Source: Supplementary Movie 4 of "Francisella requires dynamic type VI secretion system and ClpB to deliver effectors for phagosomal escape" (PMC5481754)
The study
The authors use live fluorescence imaging, gene deletions and infections to study the T6SS of Francisella novicida, a bacterium that lives inside macrophages, and to test which genes its assembly and function need.

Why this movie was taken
It gives close-up examples of two strains, wild type (labelled "wt") and a deletion of clpB (labelled "dclpB"), a gene for a general-purpose protein unfoldase. Both are F. novicida U112 carrying IglA-sfGFP, a fluorescent fusion to a protein of the T6SS sheath. Only the GFP channel is shown, in grey; brighter means more IglA-sfGFP. Bacteria were probably imaged on agarose pads at 37 °C, as in the methods. One field is shown at a time, 3.3 x 3.3 µm; ten numbered series per strain play one after another. Each lasts about 5 min with a frame every 3 s, and the printed clock (seconds) restarts with each series.

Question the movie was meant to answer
How does the IglA-sfGFP signal behave over time inside the bacteria, and does it differ between wild type and ΔclpB?

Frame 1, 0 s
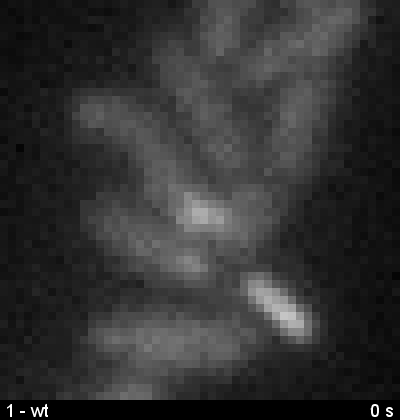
Francisella's T6SS works as a contractile injection machine that the bacterium needs to escape the macrophage phagosome. In T6SSs generally, a membrane-anchored baseplate nucleates an inner tube, and sheath subunits (IglA with IglB in Francisella) polymerise around it across the cytoplasm. The sheath then contracts within milliseconds, driving the tube out of the cell. In many other bacteria the unfoldase ClpV dismantles the spent sheath so its subunits can be reused. Francisella lacks ClpV, so the comparison with ΔclpB asks whether the general unfoldase ClpB does this job.

In this first wild-type field, most cells hold IglA-sfGFP as a dim, fairly even cytoplasmic pool, so their subunits appear largely unassembled. One cell has concentrated the protein into a bright straight rod roughly 0.7 µm long, probably a sheath spanning much of its cytoplasm. Little diffuse signal surrounds it, which would fit a polymer that has drawn in much of the pool. A neighbour carries a compact focus near one end, and another a fainter one; these could be young sheaths, contracted ones or sheaths seen end-on. A single frame cannot separate these, nor show whether the rod is still growing or ready to fire.

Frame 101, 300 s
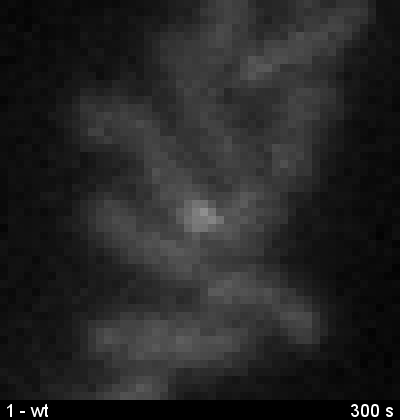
Wild-type cells run the sheath through a reusable cycle of assembly, contraction and disassembly, and contraction is by far the fastest step. The rod seen at the start drops from about 0.65 to 0.44 µm and brightens by 12 s while keeping its total signal, as expected of a contraction that packs the same subunits into less length. It then loses signal steadily, is a round focus by 48 s and is spread through the cell by about 120 s; the rounding after 12 s is therefore disassembly rather than firing.

A second cell shows the order in full. It starts a focus at one pole by 24 s and extends it inward to about 0.64 µm by 120 s while its cytoplasm dims to half. By 132 s the sheath is 0.41 µm long and brighter, so it contracted within those 12 s. It loses half its signal in about a minute and is gone by 252 s.

The cytoplasmic signal recovers in both cells while idle neighbours bleach by about a fifth, so subunits are probably released rather than destroyed. Something therefore dismantles sheaths without ClpV; ΔclpB will test whether it is ClpB. The central focus dims and recovers without a clear cycle.

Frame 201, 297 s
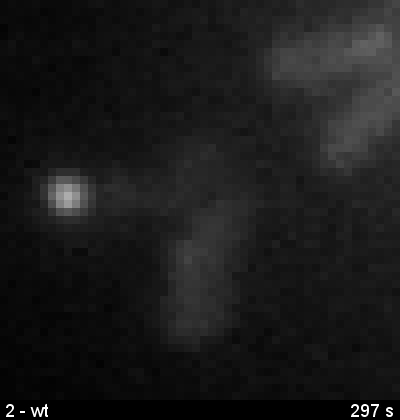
One wild-type cell builds a sheath from its own subunit pool and then contracts it. It holds diffuse IglA-sfGFP until about 141 s and nucleates a focus at one pole by 153 s. The polymer lengthens steadily to about 0.64 µm at 237 s while the cytoplasm beyond it loses nearly half its signal. The lower neighbour keeps its diffuse signal, so bleaching alone cannot explain that loss; recruitment into the polymer can. By 249 s the rod is only 0.40 µm long and brighter, with its starting end still at the pole, so it contracted within those 12 s toward its origin. By 285 to 297 s it is a compact focus losing signal as faint cytoplasmic signal returns beside it, probably the start of disassembly.

A cell at the field edge shows the other half of the cycle. It opens with a bright, elongated, probably contracted sheath beside a dim cytoplasm; the body is a compact focus by 21 s, weak by 45 s and gone by 57 s as the cell refills with diffuse signal. Cells evidently fire out of step, and the lower one shows no clear sheath at all.

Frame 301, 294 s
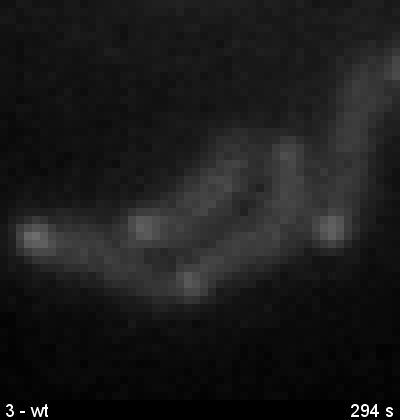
Another wild-type cell, in a new field, completes the sheath cycle in about three and a half minutes. A focus is visible at one cell end by 30 s and lengthens inward to about 0.65 µm by 126 s. By 138 s the sheath is 0.42 µm long and much brighter, so it contracted within those 12 s. It then loses signal with little further shortening until it is a fading focus by 198 s, and by 222 to 234 s diffuse IglA-sfGFP again lines the cell.

The contracted body lies about 0.35 µm inward from where the polymer began, and its inner end hardly moves. The sheath has thus shortened toward its inner end, or let go of its starting site as it fired. It stays there while it is dismantled.

The leftmost cell begins with a bright polar body and a depleted cytoplasm. The body weakens from about 42 s as its cytoplasm refills, mostly by 90 s, so subunits are probably being released; bleaching would not refill the pool. A residual focus remains, either leftover sheath or a new one starting. The weak polar foci in the neighbours persist without forming rods, so they may be stalled assemblies or resting sites.

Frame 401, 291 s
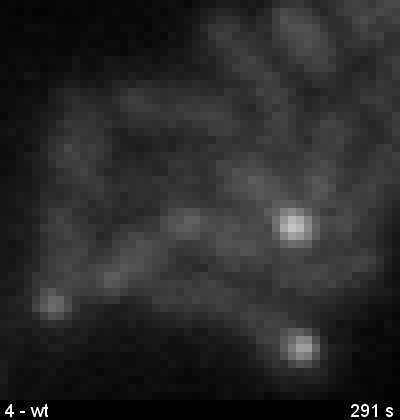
Many wild-type cells in this crowded field run the sheath cycle, out of step with one another. Two cells open with long, thin rods of 0.7 to 0.8 µm. The first shortens to about 0.5 µm and nearly doubles in peak brightness between 15 and 27 s, the second to about 0.4 µm between 27 and 39 s, so both have already contracted by 39 s. They shrink to weak foci and are gone by about 123 s. A thick, bright central body, probably contracted before the series began, becomes a round focus by 39 s and also fades.

Meanwhile three other cells build sheaths. One shows a focus by 63 s, reaches a rod of about 0.67 µm at 135 s and contracts to 0.44 µm by 147 s; it is a weak focus by 243 s and its subunits are spread through the cell by 291 s. Two others extend existing end foci as their cytoplasm dims and contract between 147 and 159 s and between 159 and 171 s. Their sheaths are still compact foci at 291 s, so disassembly is incomplete.

These foci show that some weak polar foci are assembly sites. Yet the focus in the lower-left cell persists without extending, beside an undepleted pool, so not every focus progresses within five minutes.

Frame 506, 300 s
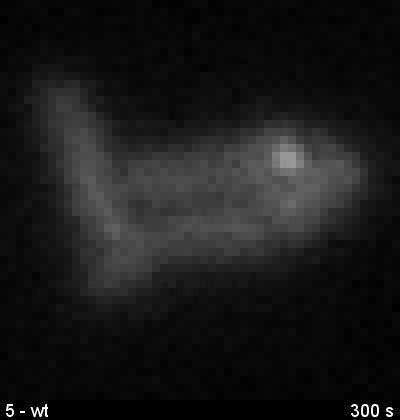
A single wild-type cell runs most of a sheath cycle here while its neighbours stay idle, which gives a built-in control for bleaching. The cell starts with diffuse IglA-sfGFP and only a faint focus near one end at 36 s. The focus is bright by 96 s and extends into a rod of about 0.7 µm by 156 s, as the cell's own cytoplasm dims more than its neighbours' does, consistent with recruitment into the polymer. By 168 s the body is 0.40 µm long and brighter, so the sheath contracted within those 12 s. It lies at the inner end of the former rod, with the starting site left dim, so the sheath shortened inward or lost its hold on that site.

Disassembly is slower: the focus weakens gradually and is still present at 300 s. Meanwhile, the depleted cytoplasm partly refills although neighbouring cells keep dimming, so subunits are probably returning to the pool. As it shrinks, the focus moves about 0.35 µm back to the starting site by 252 s. The spent sheath may be drifting or still tethered, or a new assembly may be starting at the old site.

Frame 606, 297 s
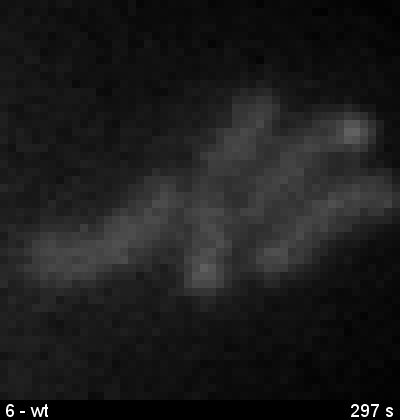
Two wild-type cells run the sheath cycle about half a minute out of step and clear their sheaths at different speeds. The lower middle cell extends a polar focus into a rod of about 0.5 µm by 69 s. By 81 s it is a compact, much brighter focus at its starting end, so the sheath contracted within those 12 s. By 153 s most of it has dispersed and IglA-sfGFP again fills the cell. A dim segment beyond this cell also brightens then, so the two may share one cytoplasm, perhaps as a dividing cell.

The upper right cell extends its polar focus into a rod of about 0.6 µm by 105 s and contracts it to 0.4 µm by 117 s. Its focus fades gradually, and its cytoplasm refills by 249 to 297 s while the idle leftmost cell dims, so bleaching cannot explain the recovery.

The two contracted sheaths start with nearly the same total signal, yet the first loses half in about 40 s and the second in about 80 s. Polymer amount alone therefore does not set disassembly time; the supply of the disassembling machinery might. Weak foci remain at both poles: either leftover sheath or new assemblies.

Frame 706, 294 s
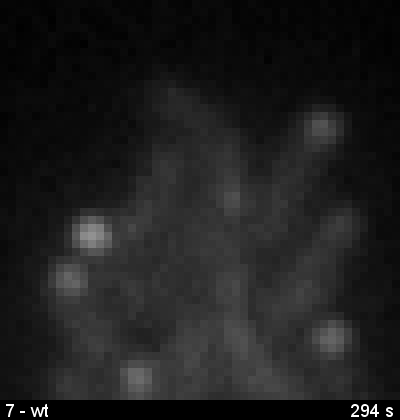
Three wild-type cells work through sheath cycles here, out of step. The upper right cell extends its polar focus inward into a rod of roughly 0.75 µm by 150 to 162 s, while its cytoplasm goes nearly dark. By 174 s the polymer is 0.49 µm long and brighter, so it contracted within those 12 s. It is a compact focus by 222 s and by 294 s is weaker with the cytoplasm partly refilled, so disassembly is under way. The lower right cell starts diffuse, forms a focus by 78 to 90 s and a rod of about 0.7 µm by 174 s, then contracts to 0.45 µm by 186 s. Both sheaths end near where they began, so the inward displacement seen earlier is not general.

The left cell opens with a bright, stout body that is probably already contracted. It briefly looks longer and reoriented at 102 s, from tilting or a second assembly, and is compact by 174 s. It loses signal throughout but still holds over a third of it at 294 s, so clearance can take well over four minutes. Two weak foci at the lower left hold their signal almost unchanged, like the static foci in earlier fields.

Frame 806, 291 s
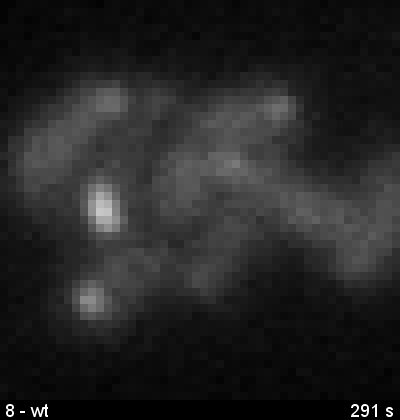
Three wild-type cells are at different stages of the sheath cycle, with assembly in one overlapping disassembly in another. The cell at the far right has a bright, slightly elongated polar sheath at 39 s. It is round and brighter by 51 s, probably contracted, weaker by 87 s and gone by 123 s, leaving diffuse IglA-sfGFP.

The middle-left cell is diffuse at 87 s, then nucleates a polar focus by 123 s and extends it into a rod of roughly 0.5 µm by 207 s. Its cytoplasm becomes much dimmer than that of idle neighbours, so the polymer has probably drawn in much of the pool. By 219 s the sheath is 0.40 µm long and brighter, so it contracted within those 12 s, and it remains bright at 291 s.

The lower-left cell adds subunits to its existing polar focus, which lengthens to about 0.5 µm by 171 s and shortens to a bright, round 0.32 µm body by 183 s, again a probable contraction. It loses half its signal over the next 70 s or so, and its cytoplasm partly refills by 291 s, consistent with subunit release. Weak polar foci in the upper cells persist beside full pools, so they may be stalled or resting sites.

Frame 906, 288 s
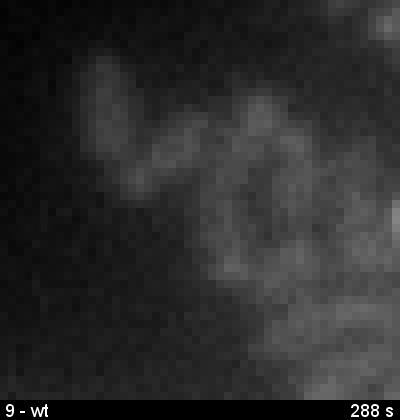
One wild-type cell runs the sheath cycle almost completely in this field, while the two leftmost cells keep diffuse pools that only dim. Its polar focus at 48 s becomes a rod that reaches about 0.6 µm at 132 s. By 144 s the body is about 0.45 µm long and brighter and lies nearly 0.4 µm inward from the starting focus, leaving the pole dim. The sheath therefore contracted within those 12 s, either toward its inner end or while detaching from its starting site. This repeats the displacement seen in the third and fifth wild-type series.

The cytoplasm away from the sheath has fallen to about half by 144 s. The sheath is a weaker, compact focus by 192 s and is gone by about 228 s, when IglA-sfGFP again fills the cell despite bleaching, consistent with subunit release. A weak signal at the original pole at 240 and 288 s may be a remnant or a new assembly.

The cell cut off at the field edge holds a bright body from about 120 to 168 s, then loses most of it within a minute, though too little is visible to stage its sheath.

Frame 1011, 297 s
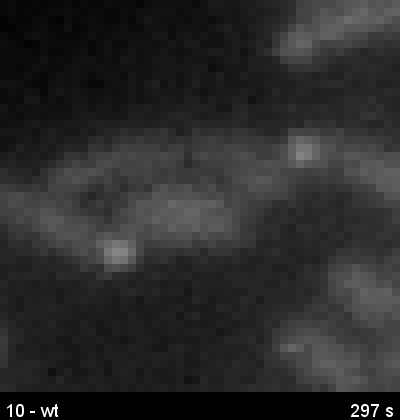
A wild-type cell can start a second assembly within a minute of clearing the first sheath. The upper left cell has a bright compact polar body and a depleted cytoplasm at 9 to 33 s, but by 93 s the body is gone and diffuse IglA-sfGFP fills the cell. By 129 s a dimmer focus stands near the same pole; it is brightest around 177 s, with the pool low again, and is dispersed by about 249 s. Such rapid rebuilding probably reuses released subunits, since new synthesis would be slow on this scale. The second body stays short throughout, so whether it fired is unclear.

Below it, a cell brightens a faint existing polar focus by 45 s and extends it into a rod of nearly 0.8 µm by 165 s. By 177 s the sheath is 0.52 µm long and brighter, so it contracted within those 12 s, toward its inner end and away from where it began. As it shrinks to a compact focus it returns to the starting site by about 273 s, as in the fifth series. By 297 s it is weaker, and its cytoplasm has partly refilled. A neighbour's focus on the right persists throughout, so some foci remain static even in cells able to dismantle sheaths.

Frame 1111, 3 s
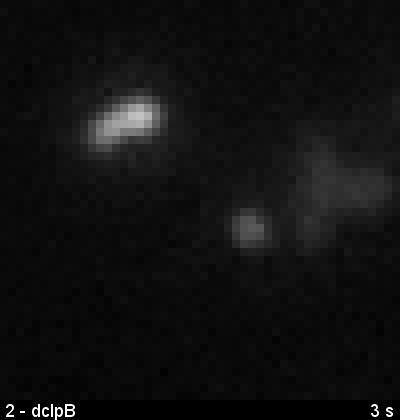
Without ClpB, Francisella can still build and contract a sheath. In the first ΔclpB field, a cell with diffuse IglA-sfGFP until about 78 s forms a focus by 102 s and a rod of roughly 0.6 µm by 162 s, while its cytoplasm falls to about a third and its left neighbour's hardly changes. By 174 s the polymer is 0.39 µm long and much brighter, so it contracted within those 12 s, as fast as in wild type. The shortened body sits about 0.25 µm inward of the starting focus, the kind of displacement also seen in some wild-type cells. A weaker focus at the other end dims by 126 s, perhaps an abortive assembly that lost subunits to the larger polymer, but a faint spot remains there.

The step after contraction differs: over the 120 s that follow, the sheath keeps its full signal and the cytoplasm stays depleted, whereas most wild-type sheaths lose half their signal in 40 to 100 s. Some wild-type sheaths also cleared slowly, so one cell only suggests impaired disassembly.

A new ΔclpB field opens with a bright elongated body, a neighbouring compact focus and diffuse signal nearby. One frame cannot tell whether these bodies are growing, spent or aggregated protein.

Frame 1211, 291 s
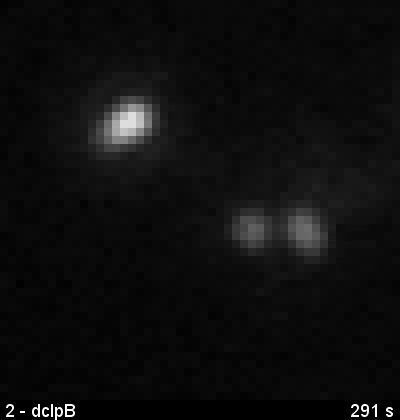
ΔclpB cells keep building sheath but show no disassembly here. The cell with the smaller pool stays diffuse through 171 s, starts a focus at its lower end by 183 s and extends it to about 0.5 µm by 219 s. By 231 s the body is 0.35 µm long and clearly brighter, with its starting end in place, so it most likely contracted within those 12 s. It then keeps its signal to 291 s. Its pool dims to half between 171 and 243 s, consistent with recruitment; the adjoining diffuse region dims too, so the two may share cytoplasm.

The upper-left cell retains nearly all its IglA-sfGFP in one bright body for 288 s, and its cytoplasm never visibly refills. In wild type, comparably bright sheaths often lost half their signal in 40 to 100 s. This body starts two-lobed, then becomes shorter, rounder and slightly reoriented by about 170 s. That is far too gradual for a firing event, so it may be two spent sheaths settling together or one tilting; an aggregate present from the start is also possible. The smaller focus nearby persists almost unchanged, but wild-type cells held such static foci too. Assembly and probably contraction thus survive without ClpB, and the case for impaired disassembly strengthens.

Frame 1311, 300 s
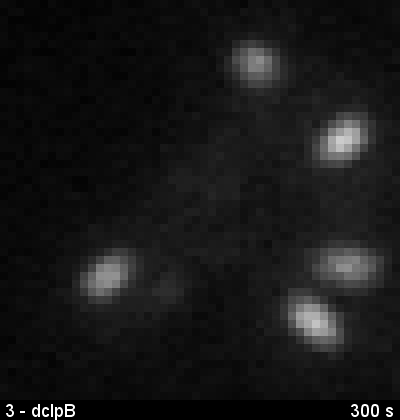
ΔclpB cells here assemble three sheaths in about a minute and a half, contract at least two of them, and dismantle none. Only two compact bodies are present at the start, beside diffuse IglA-sfGFP. One new focus, at the lower left, extends into a rod of about 0.7 µm by 72 s; by 84 s it is 0.35 µm long and much brighter. Another, at the middle right, reaches about 0.7 µm by 84 s and shortens to 0.4 µm by 96 s. Both shorten toward the end where they began, so contraction without ClpB looks normal in speed and direction. A third, at the top, appears by 24 s and is shorter and brighter by 72 s, probably contracted too. Their shared surroundings lose almost half their diffuse signal by 96 s and never recover, consistent with recruitment.

From about 96 to 300 s all five bodies persist with little loss of signal, tilting or shifting slightly as loosely held spent sheaths might. In wild type, several sheaths in a single field often cleared over this span. Three contracted or probably contracted sheaths all outlasting 200 s make chance slow clearance a poor explanation and strengthen the case that ClpB is needed for disassembly, directly or indirectly.

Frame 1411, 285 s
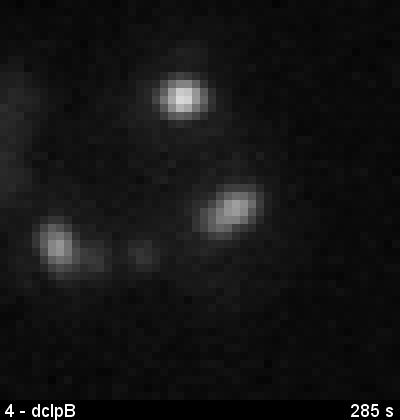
Without ClpB, a cell with a full pool can still assemble and contract a long sheath, but nothing already assembled is cleared. The central cell holds diffuse IglA-sfGFP through 141 s, starts a focus at one end by 153 to 165 s and extends it into a thin rod of about 0.8 µm by 225 s. By 237 s the body is only 0.42 µm long and much brighter, with its starting end roughly in place, so the sheath contracted within those 12 s. It then turns slightly and keeps its length and signal to the end of the series.

The last diffuse signal in this cell disappears as the rod grows, while the cell at the left edge keeps its pool, so recruitment rather than bleaching explains the loss. Because the whole diffuse area empties into one rod, it was probably one continuous cytoplasm.

Two older bodies, above and at the lower left, persist throughout without refilling their surroundings. The upper one slowly becomes rounder, more likely tilting or settling than firing. The retained pool at the left edge shows that ΔclpB cells do not all deplete their subunits, so initiation probably varies between cells. Persistence in a fourth field further supports a disassembly defect.

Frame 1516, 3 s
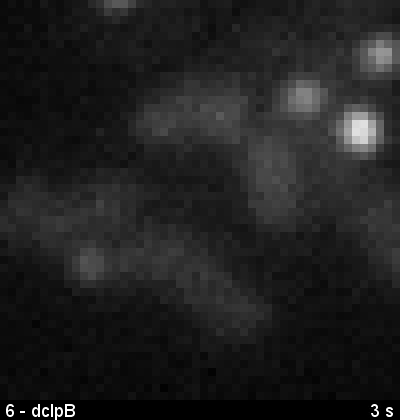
ΔclpB cells still initiate, extend and contract sheaths, but each body they make adds to a stock that is never cleared. Next to the bodies at the right, a focus appears in a diffuse area by 18 s and extends into a rod of about 0.65 µm by 66 s. By 78 s it is 0.41 µm long and much brighter, so it contracted within those 12 s, and it then persists. From about 258 s a dim extension grows beside it, possibly another assembly starting in the same cell.

The lower-left cell keeps diffuse IglA-sfGFP through 138 s, gathers a focus at its inner end by 150 to 162 s and holds a bright compact focus with a reduced pool by 198 s. It is only slightly elongated at 174 s, so whether it fired is unclear. The uppermost focus doubles in brightness between 66 and 126 s as the dim strip beside it fades, probably by recruitment.

The bright, roughly 0.7 µm body at the left resolves after 114 s into an elongated body and a dimmer focus. Either two adjoining sheaths drifted apart or one broke; both pieces persist, so separation is not disassembly. The central body shifts by about 0.25 µm without visible release of subunits.

The next ΔclpB field opens with several diffuse cells beside compact foci, so ample pools remain in some cells.

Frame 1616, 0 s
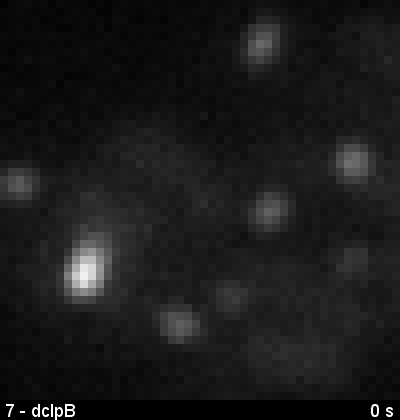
ΔclpB cells can run assembly and contraction fully, which places the defect after firing. In the lower-left cell, IglA-sfGFP polymerises from a faint pre-existing focus into a rod that reaches about 0.9 µm by 147 s as the rest of the cytoplasm goes nearly dark. By 159 s the sheath is about 0.5 µm long and much brighter, with its starting end in place, so it contracted toward that end within those 12 s. For the next 130 s its length and total signal hardly change and the pool does not refill.

The far-left cell turns its diffuse pool into a focus by 171 s and a short rod by 195 s, which is shorter and brighter by 207 s, probably a second contraction. The right-edge cell gains a focus by 207 s that then brightens. A further weak focus appears near the upper cells by 219 s, and another in a central cell at 291 s, so assembly keeps starting where pools remain. The three older foci at the upper right persist throughout. The central cells' pools only dim slowly, so bleaching cannot explain the depletion elsewhere.

The next ΔclpB field opens with mostly compact foci and little diffuse signal, as expected if spent sheaths accumulate, though their history is unseen.

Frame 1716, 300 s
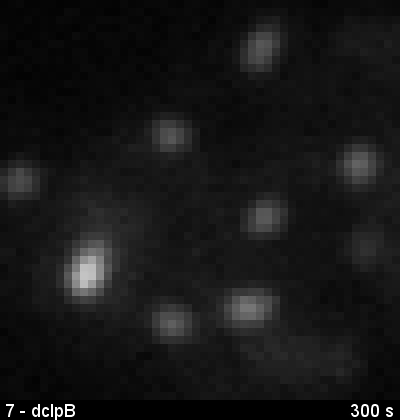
ΔclpB cells with free subunits still build sheaths, but no assembled body is cleared, so this field goes from eight foci to nine in 300 s. The upper-left cell has diffuse IglA-sfGFP through 72 s and a focus by 84 to 96 s in a dimming cytoplasm, which persists to 300 s without visible refilling. It never forms a rod at this sampling, so it either fired quickly while short or stopped growing.

The weak lower-middle focus brightens from about 60 s and extends into a rod of about 0.5 µm by 120 s. By 132 s it is 0.35 µm long and clearly brighter, so it most likely contracted within those 12 s. It changes little for the next 168 s. The faint diffuse signal beside it disappears while the cell just below keeps most of its pool, pointing to recruitment rather than bleaching alone.

The older foci, including the brightest, dim only slowly, as bleaching could explain, and drift slightly. Their persistence fits accumulated spent sheaths, though some may be stalled assemblies or protein aggregates that ClpB would normally resolve.

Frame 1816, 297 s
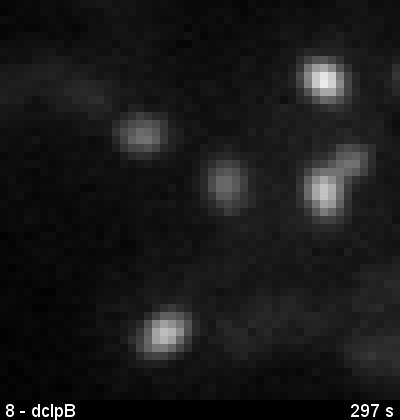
ΔclpB cells turn one more subunit pool into sheath here and clear none of the existing bodies. The lower-left cell has a weak focus below diffuse IglA-sfGFP at 45 s. The focus brightens from about 69 s and extends into a rod of about 0.5 µm by 105 s as roughly half of the pool disappears. The diffuse cells nearby dim only slowly, so recruitment explains this loss better than bleaching. By 117 s the body is 0.39 µm long and much brighter, which fits a contraction within those 12 s better than gradual tilting. It then turns and keeps its signal to 297 s, with no visible refilling.

The five older bodies all persist with little loss of signal, adding an eighth ΔclpB field without clearance. The smaller of the right-hand pair shifts about 0.1 µm after 201 s until it touches its larger neighbour. Loose spent sheaths in one cytoplasm could pack together this way, though the cell boundaries are not visible, and both remain distinct.

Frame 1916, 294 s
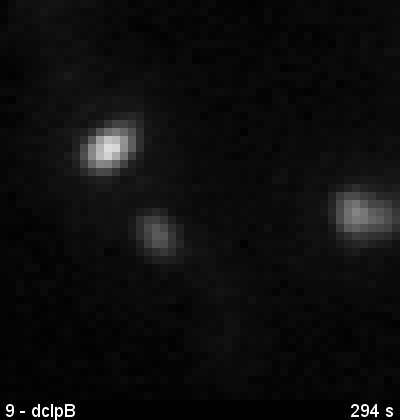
A ΔclpB cell converts much of its remaining IglA-sfGFP into one sheath body, and again nothing is taken apart. The central cell is diffuse through 138 s, shows a faint focus at its upper end by 150 s and a short rod of about 0.45 µm by 174 s. By 186 s the body is about 0.3 µm long and clearly brighter, so it probably contracted within those 12 s. The pool falls to about half meanwhile, and the faint diffuse strip beyond the brightest body dims much less over that step, so recruitment explains the loss better than bleaching. The focus keeps its signal to 294 s with no visible refilling. It stays dimmer than the upper body, probably because this cell's pool was small, which also fits its short rod.

The two older bodies persist from 6 to 294 s. The upper one turns slightly by 90 s, as a loosely held spent sheath might, and then barely changes. The one at the field edge keeps a dimmer extension, perhaps a second sheath, though it is cut off. This ninth ΔclpB field still shows no clearance.

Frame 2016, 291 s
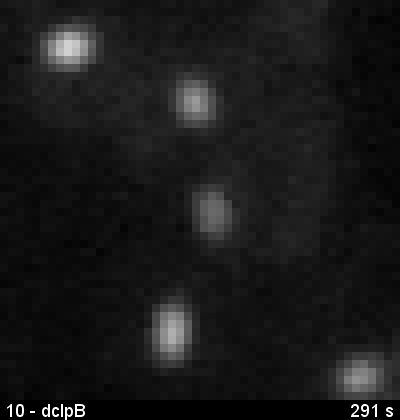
ΔclpB cells again keep every assembled body: all five IglA-sfGFP bodies present by 39 s are still there at 291 s, with no visible refilling of the cytoplasm around them. The central one is built during the series. It appears as a weak focus by 27 s and extends into a rod of about 0.6 µm by 123 s; by 135 s it is 0.37 µm long and brighter, so it most likely contracted within those 12 s. It later drifts about 0.3 µm with little loss of signal, as a loosely held spent sheath might. The others turn or shift slightly, and the faint diffuse pool to the right forms no other focus.

No clearance in ten ΔclpB fields, against repeated clearance in wild type, argues that ClpB is needed to disassemble sheaths, while assembly and contraction proceed without it. ClpB may therefore fill ClpV's role, extracting subunits for reuse, and other work finds ClpB at contracted sheaths [PMC7182274], though these images cannot show that it acts on them directly. Without recycling, further firing would probably be limited by the remaining free pool and new synthesis.

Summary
Francisella builds its T6SS sheath by polymerising IglA-sfGFP from a cytoplasmic pool. Contraction is thought to drive an inner tube out of the cell, though neither tube nor secretion is visible here. Wild-type cells repeatedly ran the whole cycle, out of step with one another. Rods grew over roughly one to two minutes, then abruptly shortened to about two thirds of their apparent length and brightened within one 12 s step. In series 1, a focus became a 0.64 µm rod by 120 s, a 0.41 µm contracted sheath at 132 s, and was gone by 252 s. The cytoplasm refilled while idle cells bleached by about a fifth, consistent with subunit release. Most contracted sheaths lost half their signal in 40 to 100 s; a few lasted minutes (series 5 and 7).

ΔclpB cells assembled and contracted sheaths in much the same way. In series 6, a rod reached about 0.9 µm at 147 s, was about 0.5 µm and brighter at 159 s, and kept its signal to 291 s. Series 3, 4 and 5 show equally abrupt shortening. Across ten series, no established bright body dispersed and no depleted cytoplasm visibly refilled. Spent sheaths thus seem to accumulate and lock up IglA.

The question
The IglA-sfGFP signal differs clearly between strains at disassembly. In wild type it cycles from diffuse to rod to compact focus and back to diffuse (series 1, 0 to 252 s; series 3, 30 to 234 s; series 9, 48 to 228 s). In ΔclpB, rods form and shorten by the same proportion and as abruptly (series 3, 72 to 96 s; series 4, 225 to 237 s; series 6, 147 to 159 s), but the products persist: all five bodies in series 3 from about 96 to 300 s, and all five in series 10 to 291 s. The movie answers the behavioural question clearly for these chosen examples. It only partly addresses mechanism: it shows neither ClpB acting on sheaths, nor secretion, nor clearance slower than five minutes. Other work places ClpB at contracted sheaths [PMC7182274]. Bodies already present at the start of a ΔclpB series need caution: a companion movie shows persistent foci in ΔclpB cells that also lack the membrane-complex protein PdpB, so some may be aggregates rather than spent sheaths. The sheaths seen to assemble and contract here do not have that problem.

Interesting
1. Weak polar foci often persisted beside full wild-type pools, and some grew into rods (series 4, contracting by 159 and 171 s). They may be poised assembly sites; moderate confidence, because remnants look similar. Test: co-label a baseplate or membrane-complex protein and ask which foci extend.

2. Most sheaths shortened toward the end where they began, but some wild-type ones ended up about 0.35 µm or more inward (series 3, 138 s; series 5, 168 s; series 9, 144 s; the lower cell of series 10, 177 s), and so did one in ΔclpB (series 1, 174 s, about 0.25 µm). In series 5 and 10 the shrinking focus then moved back to the starting site. Sheaths may detach from their anchor when they fire, or contract toward either end; moderate confidence for the displacement, low for its cause. Test: two-colour imaging of sheath and baseplate, at faster frame rates.

3. One wild-type cell cleared a sheath by 93 s and had a new focus near the same pole by 129 s (series 10). This suggests reuse of subunits, and perhaps of the site; moderate confidence for subunits, low for site. Test: photoconvert IglA in the first sheath and track it into the second, with translation blocked.

